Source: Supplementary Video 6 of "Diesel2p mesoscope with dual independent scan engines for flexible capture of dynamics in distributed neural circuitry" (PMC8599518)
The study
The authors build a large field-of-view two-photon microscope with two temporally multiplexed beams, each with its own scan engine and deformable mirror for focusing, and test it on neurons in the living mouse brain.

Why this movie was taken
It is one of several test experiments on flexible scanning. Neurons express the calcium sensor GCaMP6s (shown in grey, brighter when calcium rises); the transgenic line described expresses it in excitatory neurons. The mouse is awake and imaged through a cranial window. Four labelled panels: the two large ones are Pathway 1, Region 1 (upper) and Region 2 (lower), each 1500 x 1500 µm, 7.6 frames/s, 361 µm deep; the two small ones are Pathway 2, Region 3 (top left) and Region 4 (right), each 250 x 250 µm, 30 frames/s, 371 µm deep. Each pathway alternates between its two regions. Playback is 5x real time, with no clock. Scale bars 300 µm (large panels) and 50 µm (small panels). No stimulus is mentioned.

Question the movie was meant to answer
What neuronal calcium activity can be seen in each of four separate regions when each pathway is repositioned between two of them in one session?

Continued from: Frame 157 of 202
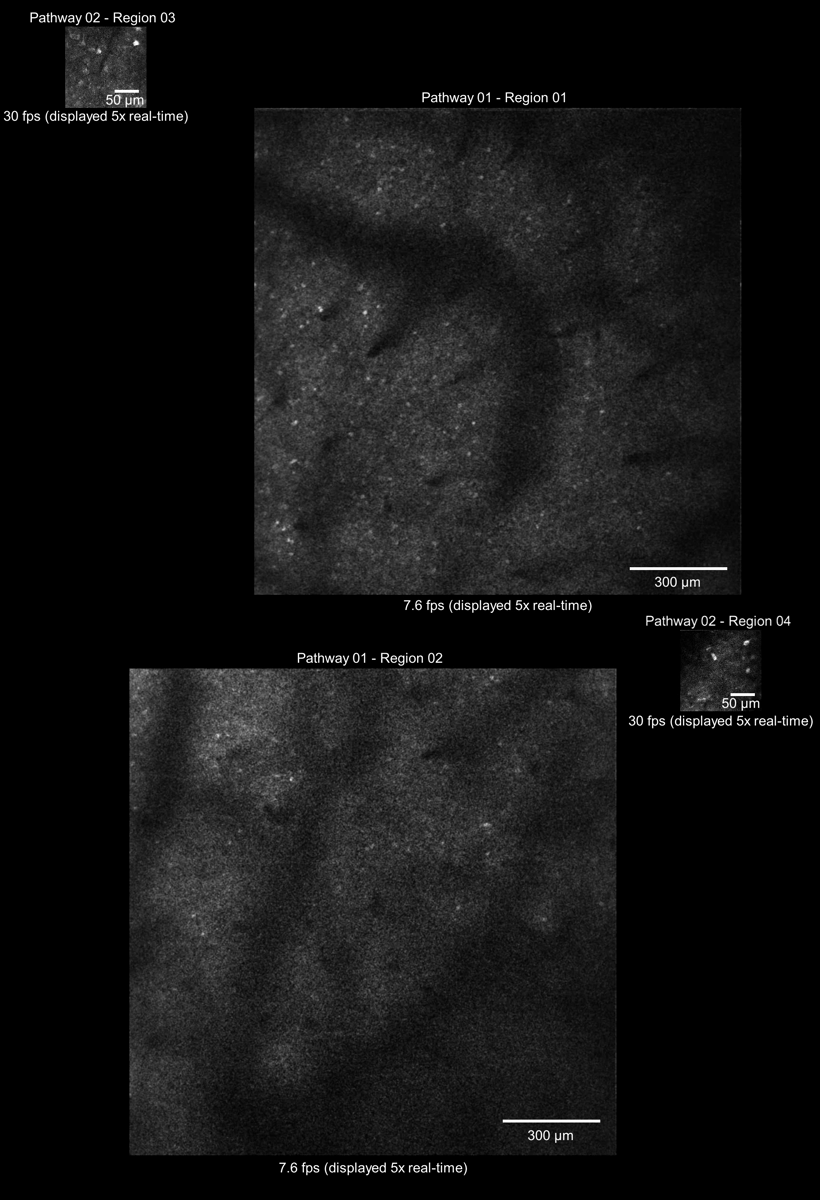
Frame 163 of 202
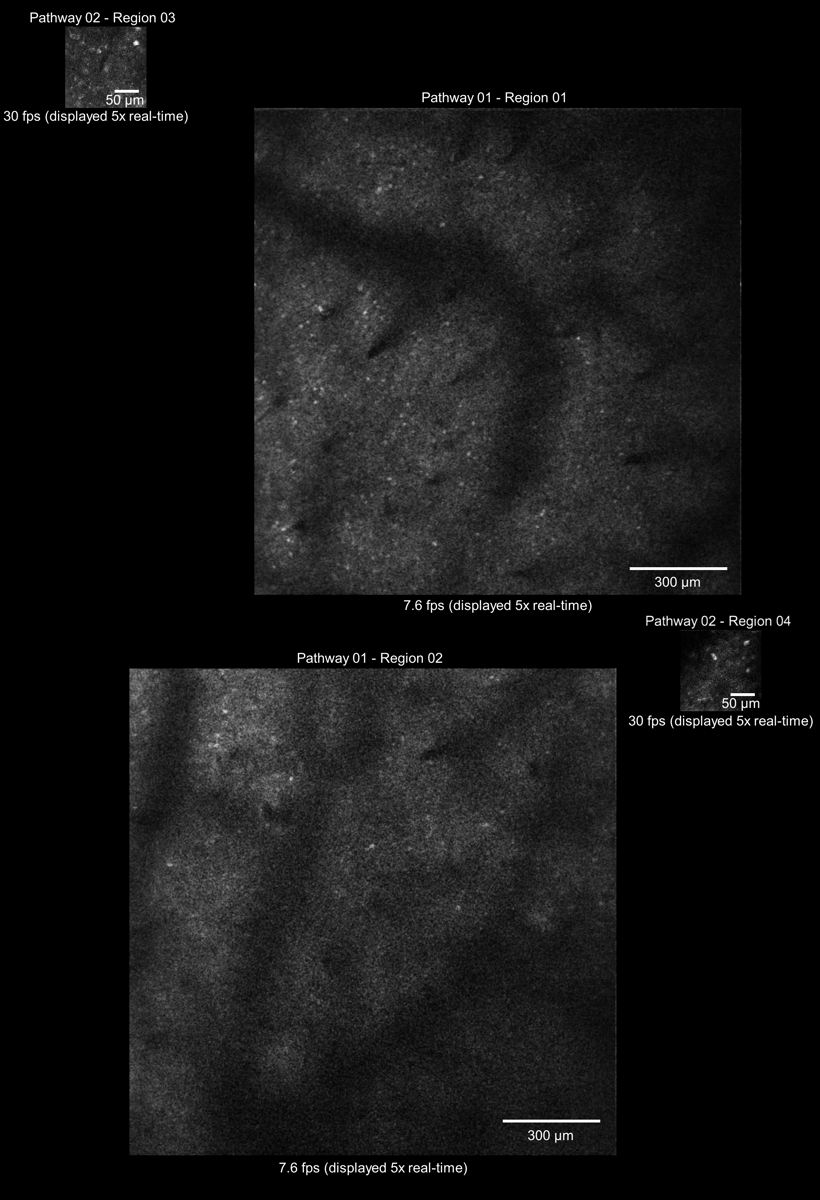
Excitatory firing is probably easing in several cells that were recently active, while a few others take over. In Region 3, the soma on the left side of the vessel-like gap loses about a third of its signal as the upper-right neuron stays bright. This fits calcium clearance in the first cell and continued firing or slow sensor decay in the second. Region 4's right-edge and lower-edge somata dim modestly, but its upper-centre signal and upper right-edge cell remain distinct.

In Region 2, a neuron in the upper-left area, silent before, lights up early and becomes one of the field's brightest, probably through a new burst. A different cell, near the left edge, emerges in the second half and persists, probably starting its own. Meanwhile the right-hand soma and the left-half neuron weaken as their bursts probably end. In Region 1, two bright groups between the left edge and the large vessel weaken, whereas a soma just right of that vessel stands out late. With the vessel shadows unchanged, these separate gains and losses fit changing activity better than a depth shift.

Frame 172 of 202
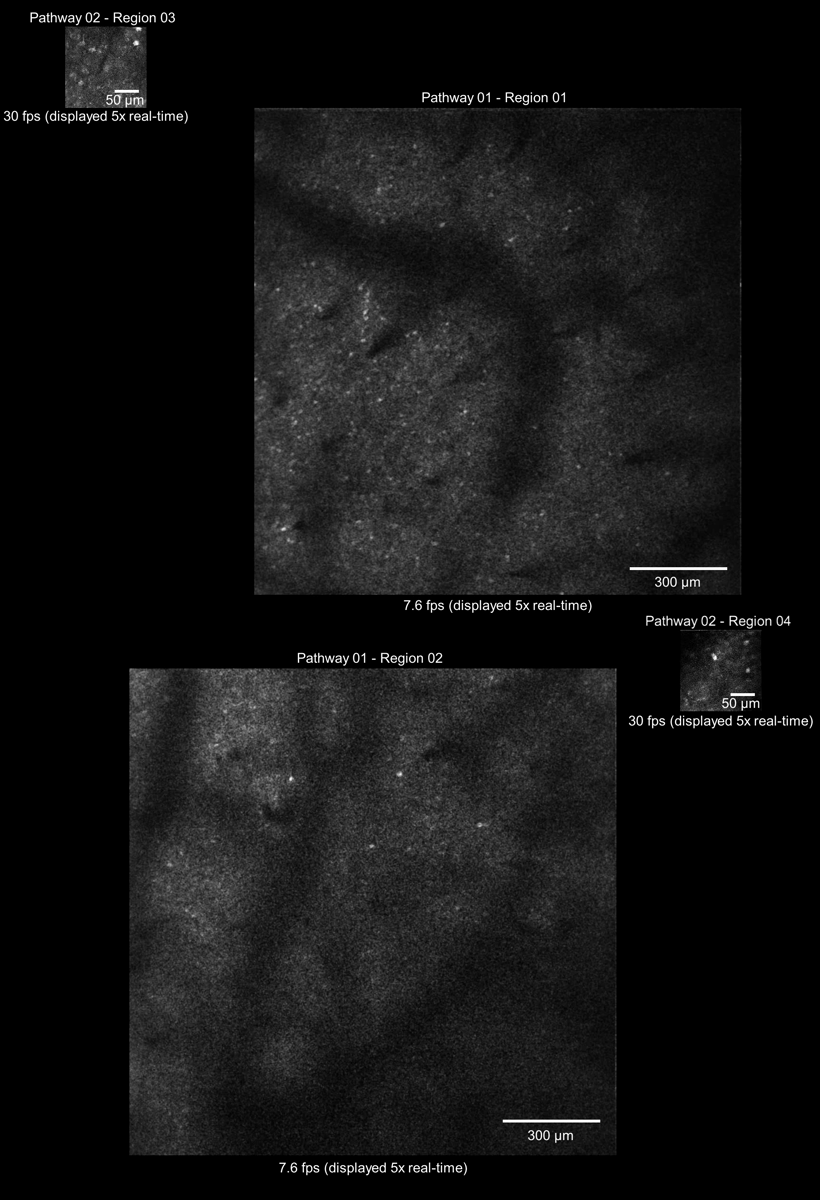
Three Region 2 neurons have probably fired bursts in close succession. The soma just above the small curved vessel strengthens first and stays bright. A cell far to its right begins to rise at nearly the same time but climbs slowly. Between them, about 330 µm from the first, a neuron that was active early in the movie lights up steeply in the second half and becomes just as intense. Their different onsets and slopes fit calcium entry in individual cells rather than a common change in light. Meanwhile the left-edge cell and the upper-left cells fade, probably as calcium is cleared.

In Region 3, a neuron at the upper edge brightens sharply about 45 µm from the still-bright upper-right cell, so two near neighbours are now active together, perhaps through shared input. In Region 4, one member of the upper-centre pair intensifies while the other holds, so these are two separately active neurons, and the upper right-edge cell weakens. In Region 1, the soma right of the large vessel dims and one low-left cell strengthens, while a short string of somata left of that vessel stands out. Nearby vessels do not change, so the string probably reports neurons firing at similar times.

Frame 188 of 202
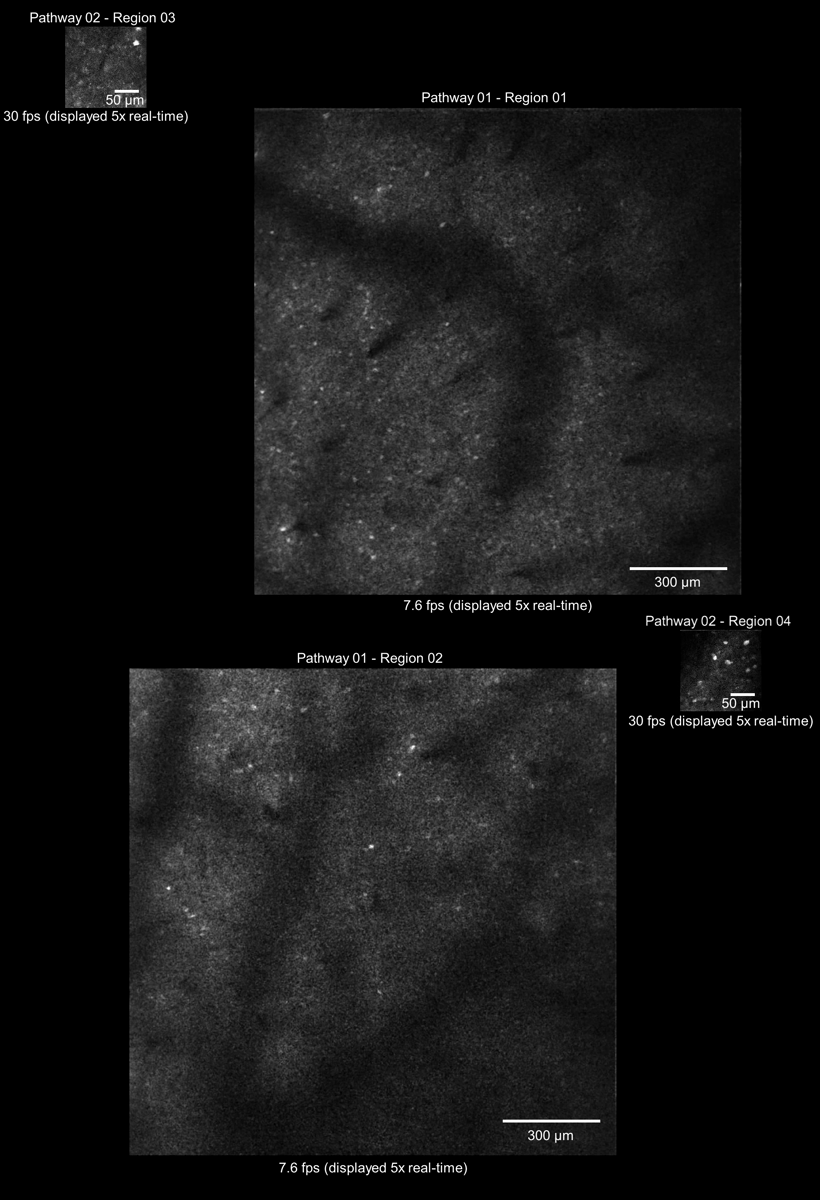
Region 4 has probably entered a bout of shared firing. Several excitatory neurons, most in its upper half and two toward the lower left, light up one after another within about a second near the start of the second quarter to mid-interval. One small upper soma and the lower-left cells then fade, while the main upper somata and one member of the upper-centre pair stay bright to the end. The haze rises with them and then falls while these somata remain bright, so a general increase in light is a poor explanation. Shared input could have recruited them, but the staggered onsets mean they did not fire as one.

In Region 2, the soma above the small curved vessel, its partner to the right and the third cell farther right lose signal, probably as calcium clears after their bursts. A mid-field neuron strengthens and holds, left-half somata emerge, and a close pair about 90 µm from the fading partner flares only at the end.

Region 3's upper-right cell stays bright as other somata dim. In Region 1, the string left of the large vessel fades while some low-left cells and the cluster above that vessel gain signal, a further exchange of active cells.

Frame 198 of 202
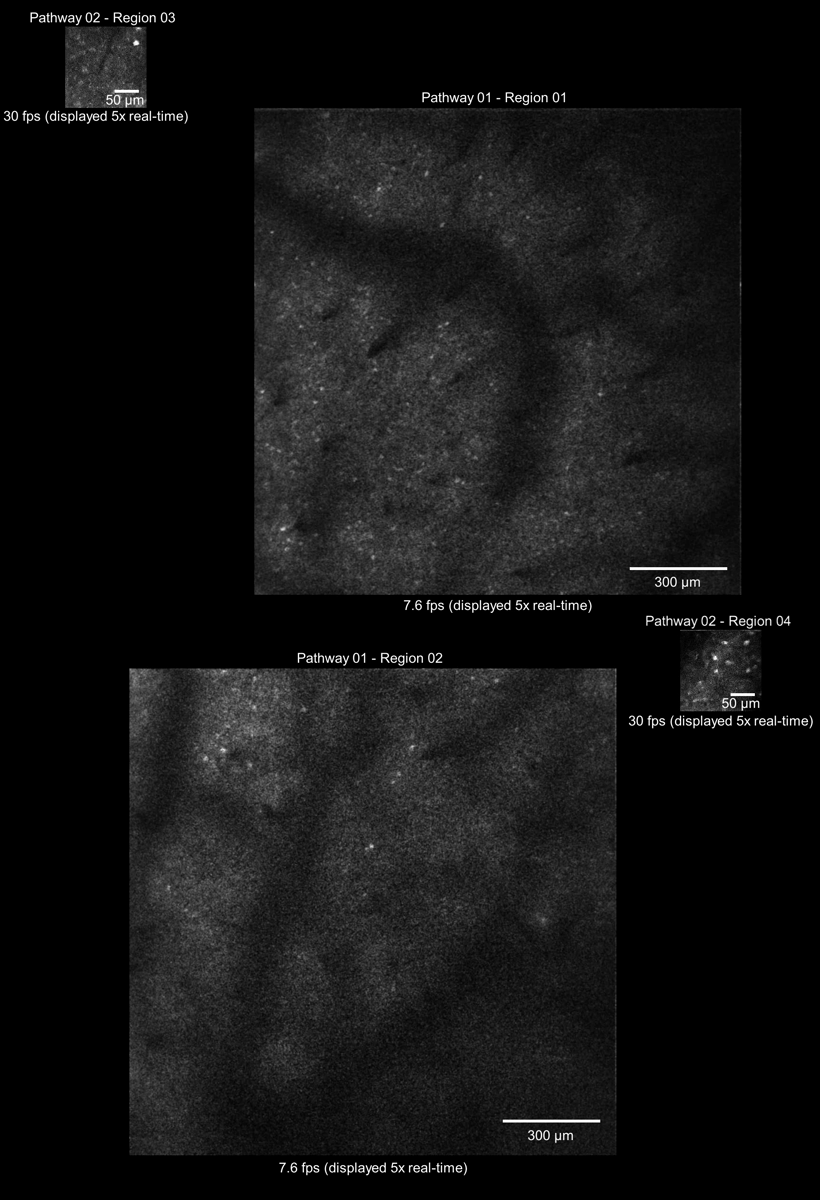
Excitatory activity in Region 2 is probably passing to its upper-left group. A soma there brightens steeply by mid-interval and remains bright, probably because a spike burst has loaded GCaMP6s with calcium; a close neighbour about 50 µm away gains only weakly. Over the same period, the late-flaring pair near the upper middle, the bright mid-field neuron and the left-half somata lose signal, as expected when firing falls and calcium is cleared. These opposite changes argue against a uniform change in light.

Region 4's bout is winding down in some cells and spreading to another: its main upper somata remain bright but decline somewhat, while a soma just below the upper-centre cell flares late. A cell that lights up as its neighbours fade points to its own calcium entry.

In Region 3, the upper-right neuron stays bright as its upper-edge neighbour weakens, so their joint activity was not tightly coupled. In Region 1, gains and losses among somata are nearly balanced and the low-left cells persist. The haze of Regions 1 and 2 falls together late, which could reflect lower neurite activity or a change in their shared beam path.

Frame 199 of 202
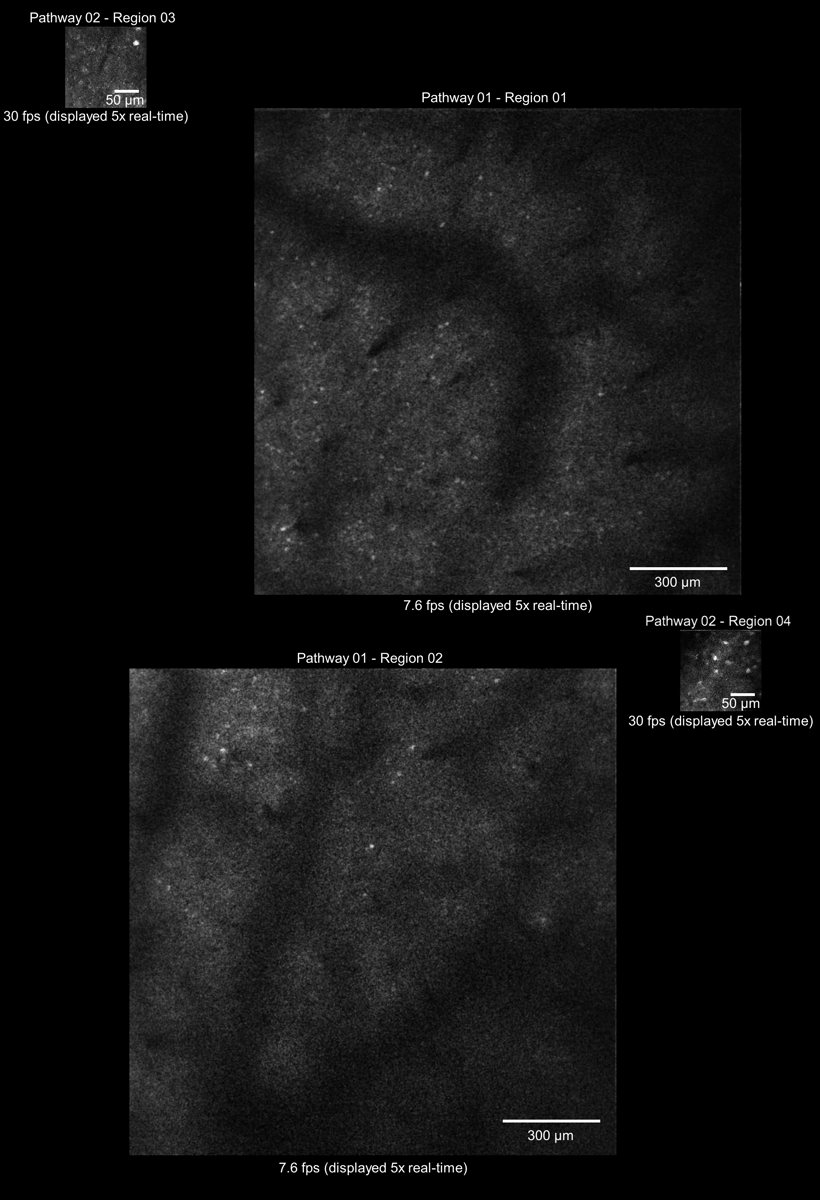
The set of active excitatory neurons did not visibly change over this single-frame step. In Region 2, the bright soma of the upper-left group stays bright, as do the mid-field neuron and the cells near the upper middle. Region 3's upper-right cell, Region 4's main upper somata and Region 1's low-left cells also persist. The small brightness differences are no larger than frame-to-frame flicker, so they are not evidence that firing has started or stopped.

This stability is expected: at the stated rates and playback speed the step is probably about a sixth of a second, short compared with the second or more over which GCaMP6s decays, so calcium-loaded sensor would stay bright whether or not a cell was still spiking. Successive frames also appear to share averaged data, so persistence across one step says little about firing. The stronger evidence that these signals are real is that the same somata stay bright over many frames.

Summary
Excitatory cortical neurons admit calcium when they spike, and GCaMP6s reports this as a bright soma that fades over a second or more (known from other work). In this movie, small, changing sets of neurons were active in all four regions, with no travelling wave. The movie has no clock; the stated rates and playback imply about a sixth of a second per frame, or roughly 33 seconds in all. Region 3 gave the clearest early transients, in two cells by frame 16. By frame 34 many Region 4 cells and their haze had brightened; this gave way to a few strong cells by frames 46-64. Region 2's brightest neuron declined from frame 34 and was weak by 74-88, and another flared by 96. Around frames 120-128, neurons in Regions 1, 2 and 3 lit up within about a second of each other. A pair in Region 4's upper centre flared by 136, and several more Region 4 cells joined in sequence at 172-181. These changes probably reflect spike bursts and calcium clearance. The vessels held their position and contrast, so movement is an unlikely cause of the strong ones.

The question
The movie answers this partly. Changing calcium signals from individual neurons are visible in all four regions. They are clearest in Region 3 (frames 16, 114, 125, 157) and Region 4 (51, 118, 136, 175-182). In Region 2 a few strong cells rise and fall (96, 125, 170, 188). Region 1 contains many somata with weaker changes, plus clear single-cell events (18, 80, 118, 123, 134). Vessel shadows that stay within a few micrometres show that each pathway kept returning to the same tissue. The haze of Regions 1 and 2 brightens and dims together by several percent, which Regions 3 and 4 do not follow; because the two share a pathway, this could be common neurite activity or light delivery, so small whole-field changes there should not be read as firing. The movie does not give spike counts, links to behaviour or the exact relative timing of the regions. In other recordings at population-imaging resolution, most single spikes and many pairs go undetected (PMC8060029), so quiet cells may not be silent.

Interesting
Region 3's upper-right neuron was active in repeated bouts (rising at frames 13, 114 and 155, and bright to 199), while other cells in its field mostly had one or two. It may receive unusually strong input or be intrinsically excitable. I am fairly confident of the recurrence, but not of its cause. Longer recordings with targeted patch-clamp could separate input from excitability.

Region 4's somata and haze brightened together (frame 34), and several of its somata did so again within about a second (172-181), in a staggered order. This could reflect shared input, perhaps linked to arousal. My confidence is moderate, because focus could contribute to the weaker gains. Tracking pupil and locomotion, with an activity-independent red marker to correct for movement, would test it.

Region 2's brightest neuron fell in stages: strong to frame 34, about half by 51-64, weak from 74 to 134, and lost in the noise by 157. It may have switched from prolonged firing to quiet. Fixed high resting fluorescence is unlikely, and neighbours that brighten as it fades argue against a general loss of light, but bleaching or a local depth change is possible, so confidence is moderate. Volumetric imaging with simultaneous cell-attached recording would distinguish these.

